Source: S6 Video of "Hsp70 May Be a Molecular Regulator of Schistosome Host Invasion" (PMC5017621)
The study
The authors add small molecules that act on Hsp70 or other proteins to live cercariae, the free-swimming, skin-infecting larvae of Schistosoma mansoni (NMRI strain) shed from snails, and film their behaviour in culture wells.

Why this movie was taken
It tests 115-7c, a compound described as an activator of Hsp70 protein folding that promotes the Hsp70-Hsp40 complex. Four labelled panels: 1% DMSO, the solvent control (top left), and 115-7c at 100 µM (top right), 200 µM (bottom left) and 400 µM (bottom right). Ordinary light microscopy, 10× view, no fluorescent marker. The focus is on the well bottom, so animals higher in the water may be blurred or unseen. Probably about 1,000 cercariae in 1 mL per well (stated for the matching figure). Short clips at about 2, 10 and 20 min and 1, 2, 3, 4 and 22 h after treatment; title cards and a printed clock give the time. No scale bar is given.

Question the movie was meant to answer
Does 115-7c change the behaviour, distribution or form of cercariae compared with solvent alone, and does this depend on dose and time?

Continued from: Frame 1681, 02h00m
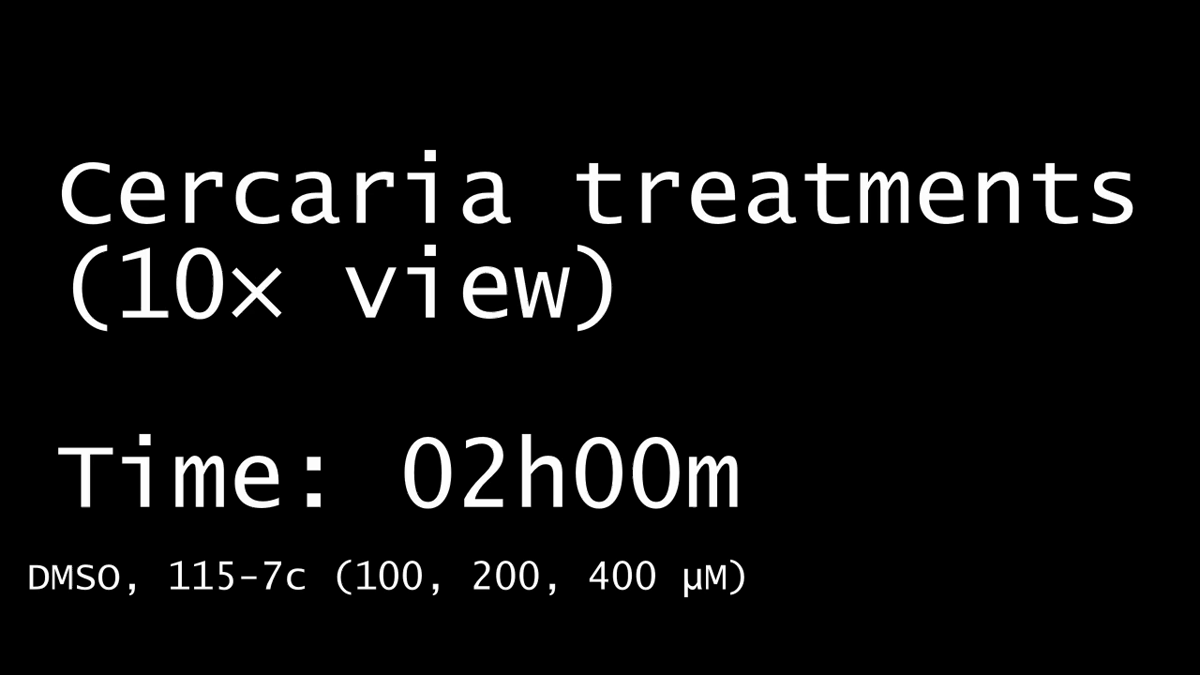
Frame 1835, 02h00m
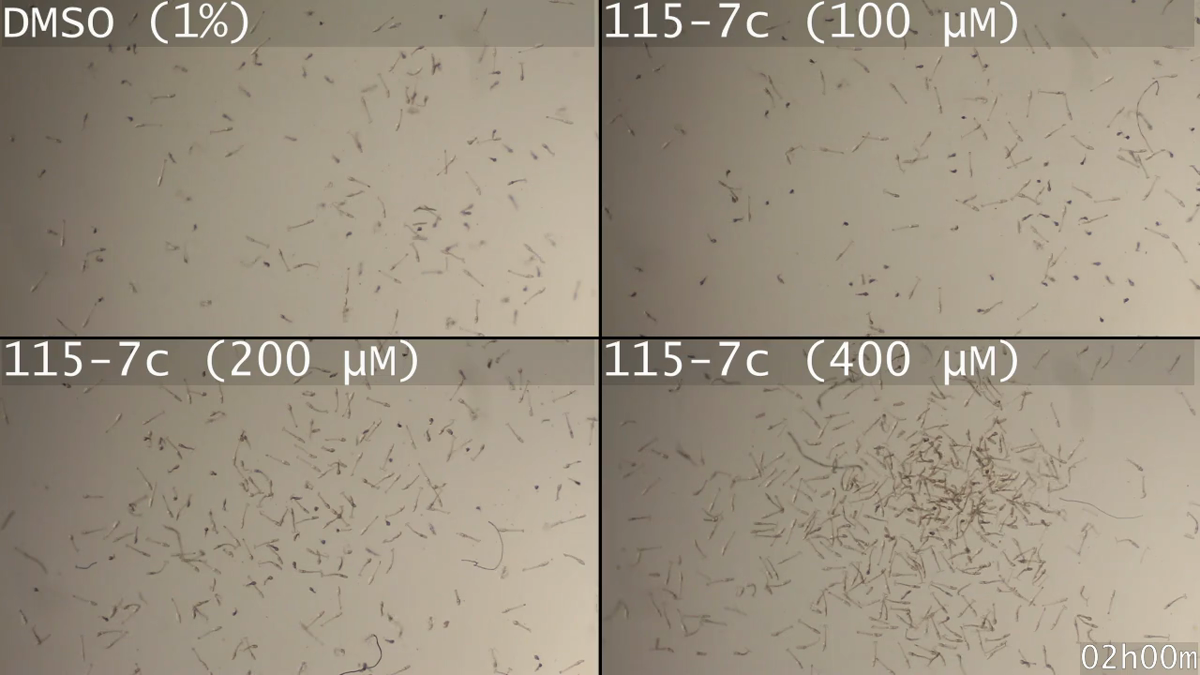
The response to 115-7c is now diverging by dose: 400 µM cercariae remain crowded on the well bottom, while the 100 µM gathering seen at one hour is no longer in view. Those larvae are now about as scattered as the DMSO larvae, and many are short, dark and probably tilted, so their posture resembles the control. The 200 µM larvae form a broad field without a tight core, mixing flat and tilted bodies. At 400 µM a packed core persists within a wide halo of mostly straight, flat larvae.

This weakens my 20-minute reading of a steadily progressive effect at lower doses. Larvae at 100 µM may have recovered or adapted, perhaps as the compound was cleared or bound, or the group may simply have moved out of view. At 400 µM, sustained weakening of tail beating remains likely. Heads and tails still mostly stay joined, so transformation is not evident. Some blurred DMSO larvae probably lie above the bottom. One view cannot show who is beating.

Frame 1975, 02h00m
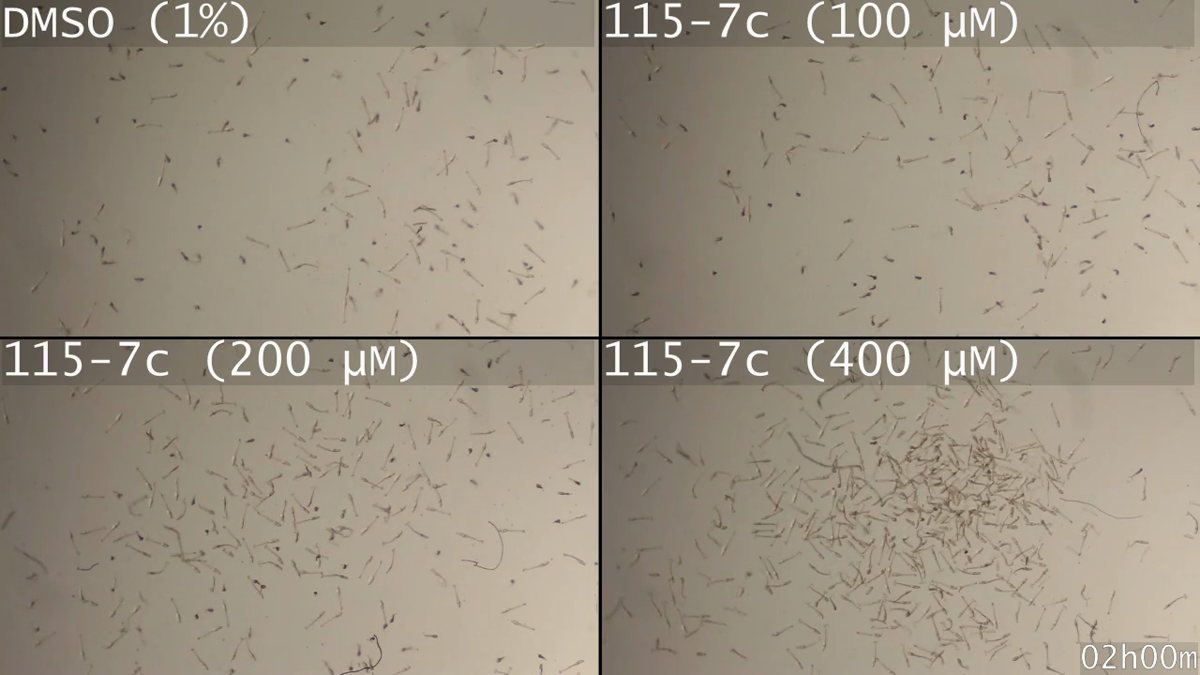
Movement now falls with dose. Through this part of the two-hour clip, about four in ten traceable DMSO larvae hold their place, nearly half at 100 µM, about seven in ten at 200 µM and eight in ten at 400 µM. The 400 µM halo is mostly still, while the packed core keeps changing its internal arrangement and ends slightly more open. Some core larvae therefore probably still twitch or beat and nudge their neighbours, so severe but incomplete weakening of the tail motor fits better than complete paralysis.

At 100 µM larvae switch between flat and tilted postures, and some arrive or leave, much as in DMSO. Because these larvae are visibly active, the loss of their earlier gathering more likely reflects preserved or recovered motility, though the group could still lie out of view. The 200 µM larvae also turn and shift within a field that stays broad.

Most 400 µM larvae still join head and tail, but about two dozen short, pale bodies lie still there with no visible tail, against fewer than ten in each other well. The body-tail junction may thus be starting to fail in a minority, although a faint attached tail could be missed. The cause could lie in muscle, nerve or energy supply, and does not by itself implicate Hsp70.

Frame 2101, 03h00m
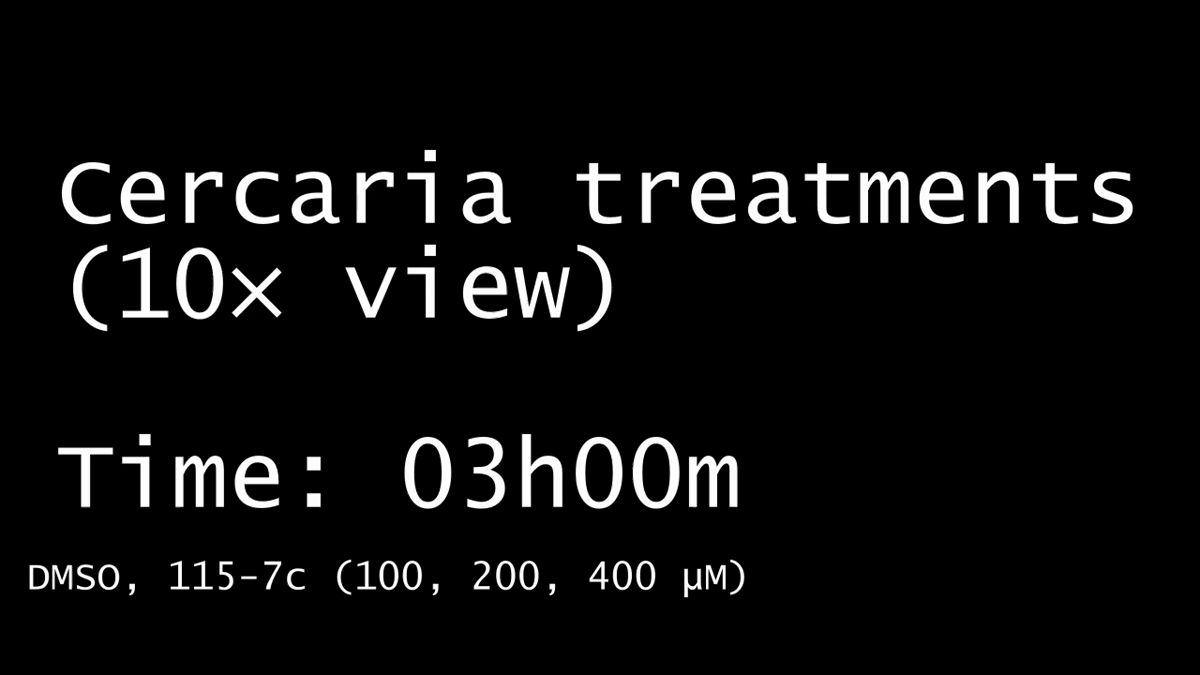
The 400 µM larvae end the two-hour clip still confined to the bottom, and those outside the core are mostly still. At the near edge of their halo, traceable larvae, including a small stack lying side by side, keep place and orientation throughout. The packed core persists as its members go on shifting, so I would not read its slight opening as the start of dispersal.

The tail motor clearly still works at the lower doses. At 100 µM, larvae blur, then reappear in new positions or postures, as beating larvae would, beside others that rest throughout. At 200 µM, short dark larvae, probably tilted, come and go among flat neighbours that rest. DMSO larvae likewise pivot or shift beside resting ones, and about half of them move against about one in five at 400 µM. The dose difference is thus probably in how often or how strongly tails beat, not in whether larvae ever rest.

The three-hour card shows no larvae. Persistent crowding only at 400 µM would support lasting impairment there, with partial tolerance or recovery below it.

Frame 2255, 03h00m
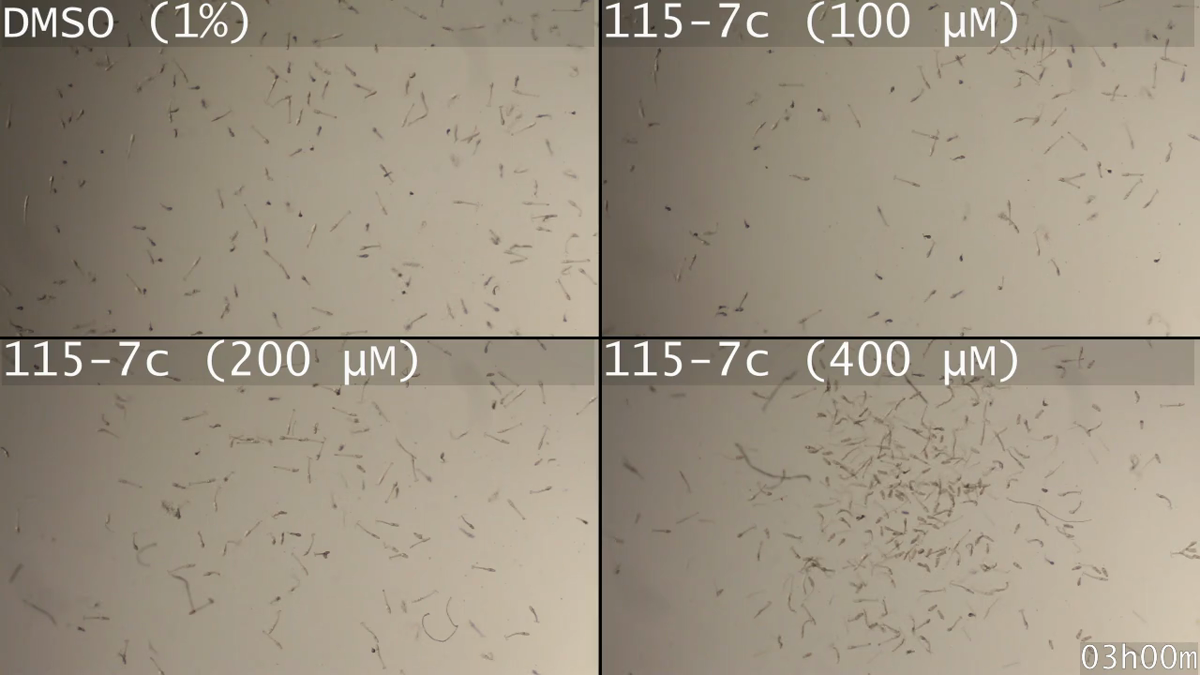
The gathering response now persists only at 400 µM. There a packed core with a looser halo still covers the well bottom, though fewer larvae are in view than at two hours. The 200 µM larvae have thinned to roughly control density, around the same strands that lay beside their earlier crowd, so they have left that part of the bottom. The 100 µM larvae are sparse apart from a loose patch, and some lie crossed over one another. Many 200 µM larvae still lie flat and extended, whereas short, tilted profiles remain common in DMSO, so some weakness may linger at 200 µM even as its crowd disperses.

Among the 400 µM bodies, many are now short, pale spindles with no visible tail, and others are curved. Tail loss is the likeliest reason for the spindles, because a tilted intact larva looks short but dark; contraction or overlap could still explain some. Most bodies elsewhere keep their tails, so intact form can no longer be assumed only at 400 µM.

A threshold fits: lower doses may be tolerated or cleared, while 400 µM exceeds that capacity. General toxicity remains as plausible as altered Hsp70 cycling.

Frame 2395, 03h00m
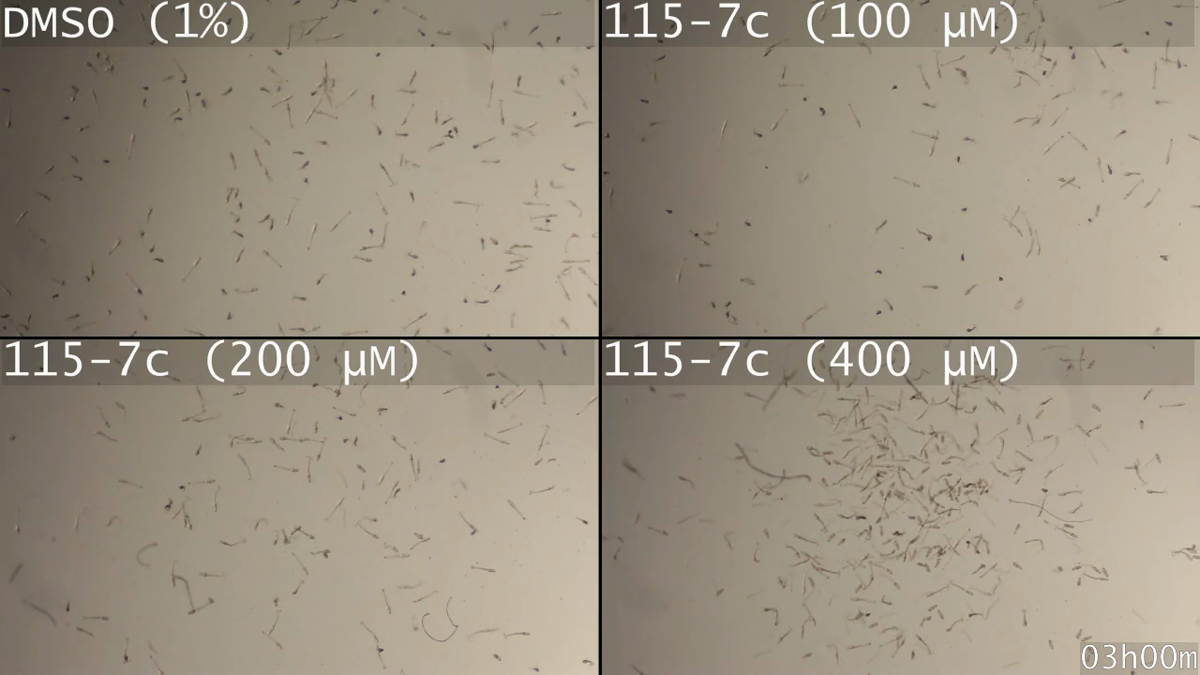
The 400 µM larvae stay held on the bottom through this clip, and many short, pale spindles among them keep their length and place, which a passing bend or tilt would not. About three dozen short bodies without a visible tail lie still there, against a dozen or fewer in each other well, so tail loss is now probable in a minority. Other larvae in the crowd are long and straight with tails joined, so the well holds a mixture. The core is not inert: its packing keeps rearranging while its outline and many edge larvae stay put. Residual contractions, with passive nudging of neighbours, probably drive this.

DMSO larvae remain clearly motile, and about two thirds of those that can be traced turn, arrive or leave, against about a third at 400 µM. Several come together around one dark, probably tilted, larva, so brief local grouping needs no drug. At 200 µM, a row of flat larvae rests throughout while others shift, consistent with mild or no remaining impairment.

At 100 µM, some larvae regroup or leave while crossed pairs rest in place.

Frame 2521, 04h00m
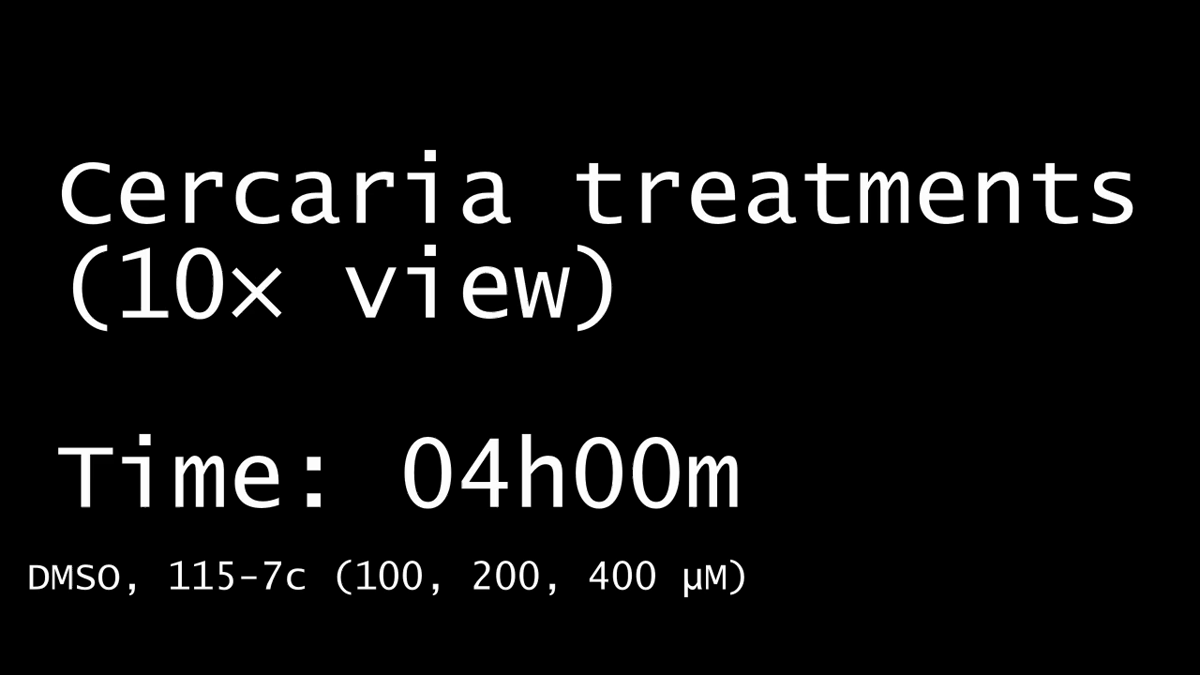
By the end of the three-hour clip, the contrast is between working tail motors in DMSO and a crowd at 400 µM that stays put. DMSO larvae blur, probably while beating, and turn or leave, so only about a third hold their place. A short file of mostly tilted larvae shifts, then comes apart within the clip, so control groups are transient. At 400 µM about seven in ten traceable larvae hold their place and the crowd keeps its outline, as expected if bursts are too weak or rare to carry larvae off the bottom. Its core still rearranges, though less than earlier in the clip.

The 200 µM larvae are intermediate: about six in ten stay put, including a row of flat animals, yet a small group nearby briefly blurs and rearranges. Their tails therefore probably still beat, though perhaps less often. The 100 µM larvae stay sparse and about half relocate, which supports preserved or recovered motility.

The four-hour card shows no larvae. From here, dwindling glycogen could slow controls too, so later stillness at any dose must be judged against DMSO.

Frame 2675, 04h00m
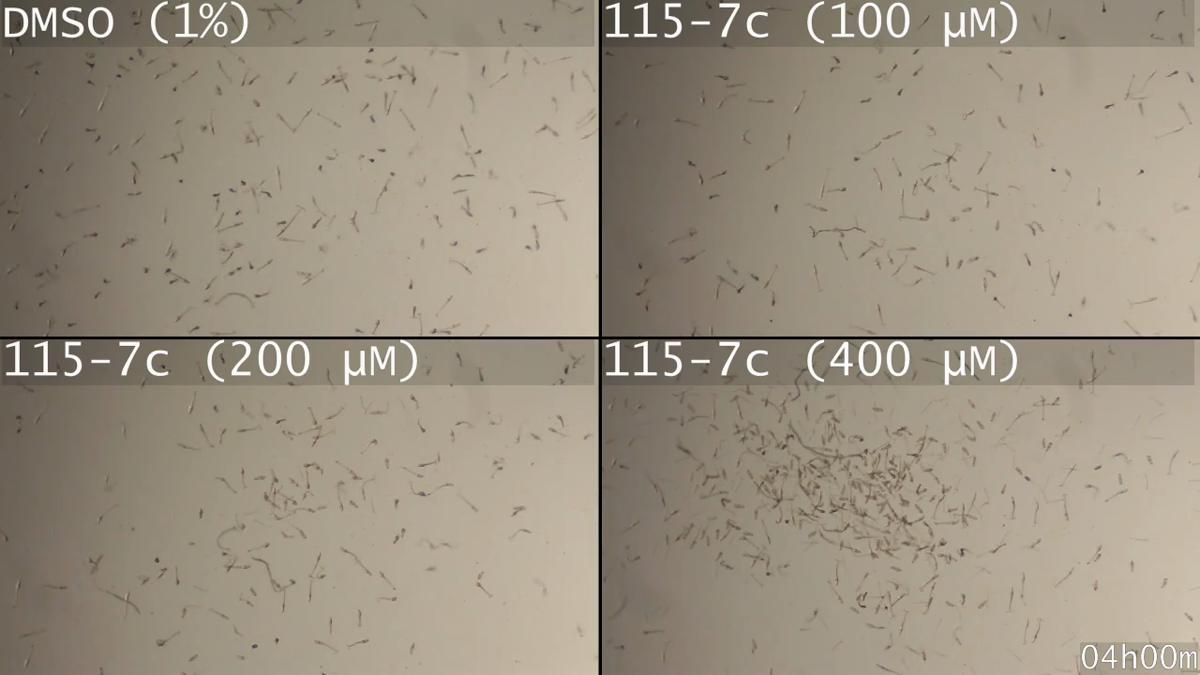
At four hours the 400 µM larvae remain crowded on the bottom, and many have probably lost their tails. Around the core, where overlap is low, many bodies are short, pale spindles with no visible tail, and a few thin, forked profiles appear to lack a head. A tilted intact larva usually looks short and dark, as in DMSO, so tilting explains these pale shapes poorly. Loose-looking tails beside tailless bodies extend the change suspected since two to three hours, though weak contrast could hide some attached tails.

Shedding could mean that transformation has been triggered without skin, or that a failing body-tail junction is breaking. Shape alone cannot decide.

DMSO larvae stay dispersed, many with heads, tails and forks joined, so four hours in the well does not by itself produce this form. More of them are on the bottom than at two minutes, a slow rise that settling or waning energy could cause. The 100 µM larvae resemble them in form. At 200 µM a small, loose central group remains, most of its larvae still with tails.

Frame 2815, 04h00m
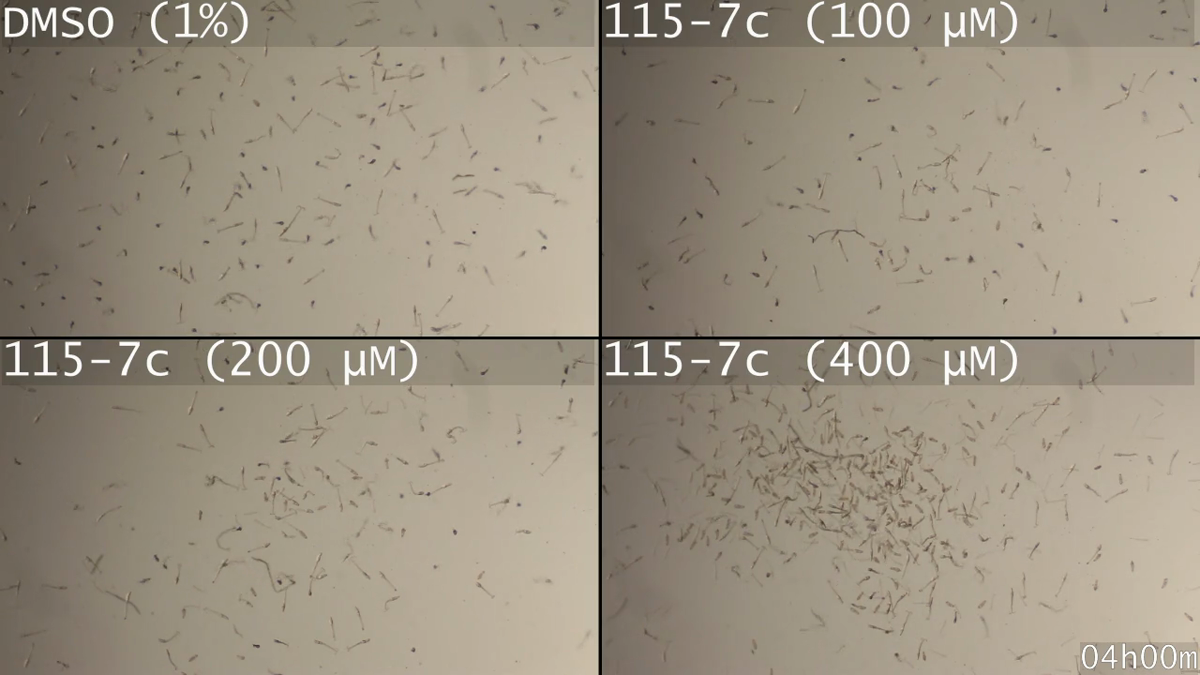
The tail motor still lifts and turns DMSO larvae at four hours, so their energy reserves have not yet limited swimming enough to explain the 400 µM crowd. About seven in ten traceable controls change place in this part of the clip, as many as at two minutes. Some rest throughout, including a pair lying in a V, while neighbours pivot, arrive or leave. One small control group shifts from flat to short, dark, probably tilted profiles.

At 400 µM about three quarters of traceable larvae hold their place. The core keeps its outline while its packing shifts, and many short, pale spindles persist across it and its fringe. Their persistence makes a passing tilt or bend unlikely and strengthens the case for tail loss, but no larva is seen shedding its tail, and some faint attached tails remain possible.

The 200 µM larvae are intermediate: their loose central group rearranges and opens slightly while about six in ten larvae stay put. The curved strands beside that group are the fibres that have lain in this well since the start, not curled larvae. At 100 µM, about half of the larvae leave or reorient, consistent with little remaining impairment.

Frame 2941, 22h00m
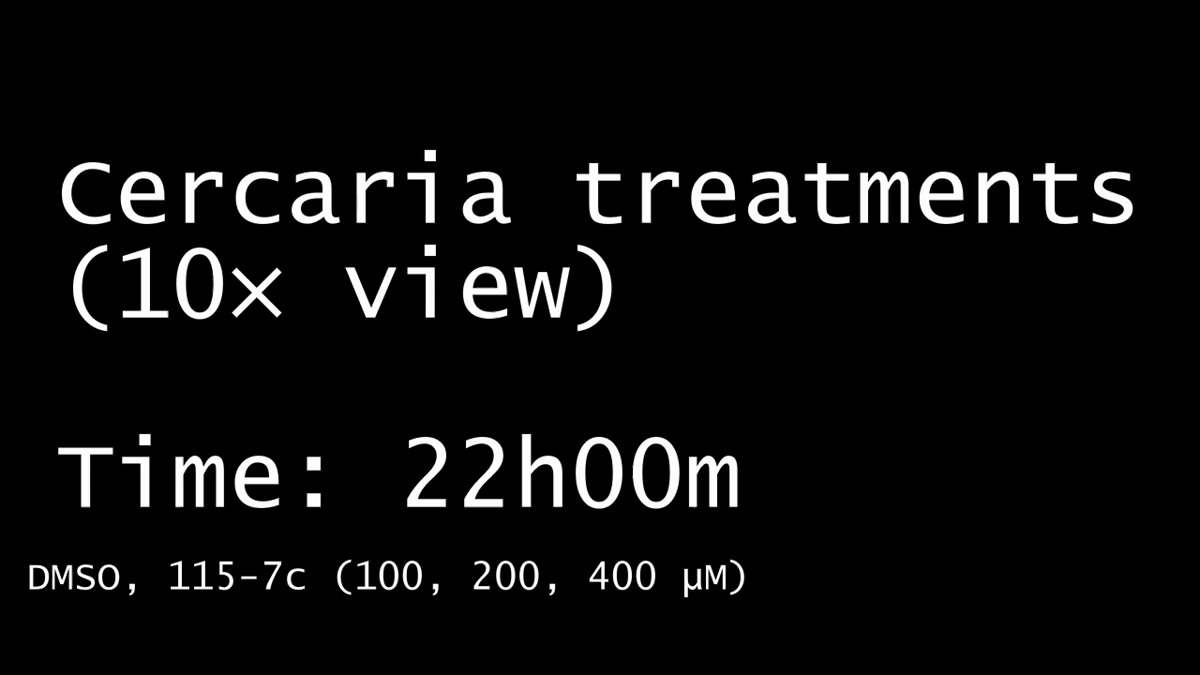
The tail motor keeps working at the lower doses to the end of the four-hour clip, while the 400 µM crowd stays put. In DMSO, short, dark, probably tilted larvae appear among flat neighbours that rest, and about seven in ten traceable larvae move. At 100 µM, larvae regroup or leave, and a little under half move. At 200 µM, larvae in the loose central group keep rearranging, and just over a third of those that can be traced move. At 400 µM about a quarter do so; larvae along the crowd's edge mostly hold position, and none is seen dropping its tail. Loss of movement thus follows dose at this time.

The 22-hour card shows no larvae. The 18 unfilmed hours are long enough for glycogen to run down even in DMSO, and for new protein synthesis or death to contribute. Only differences from the aged controls can therefore be credited to 115-7c, and any further tail loss could be either transformation or breakdown.

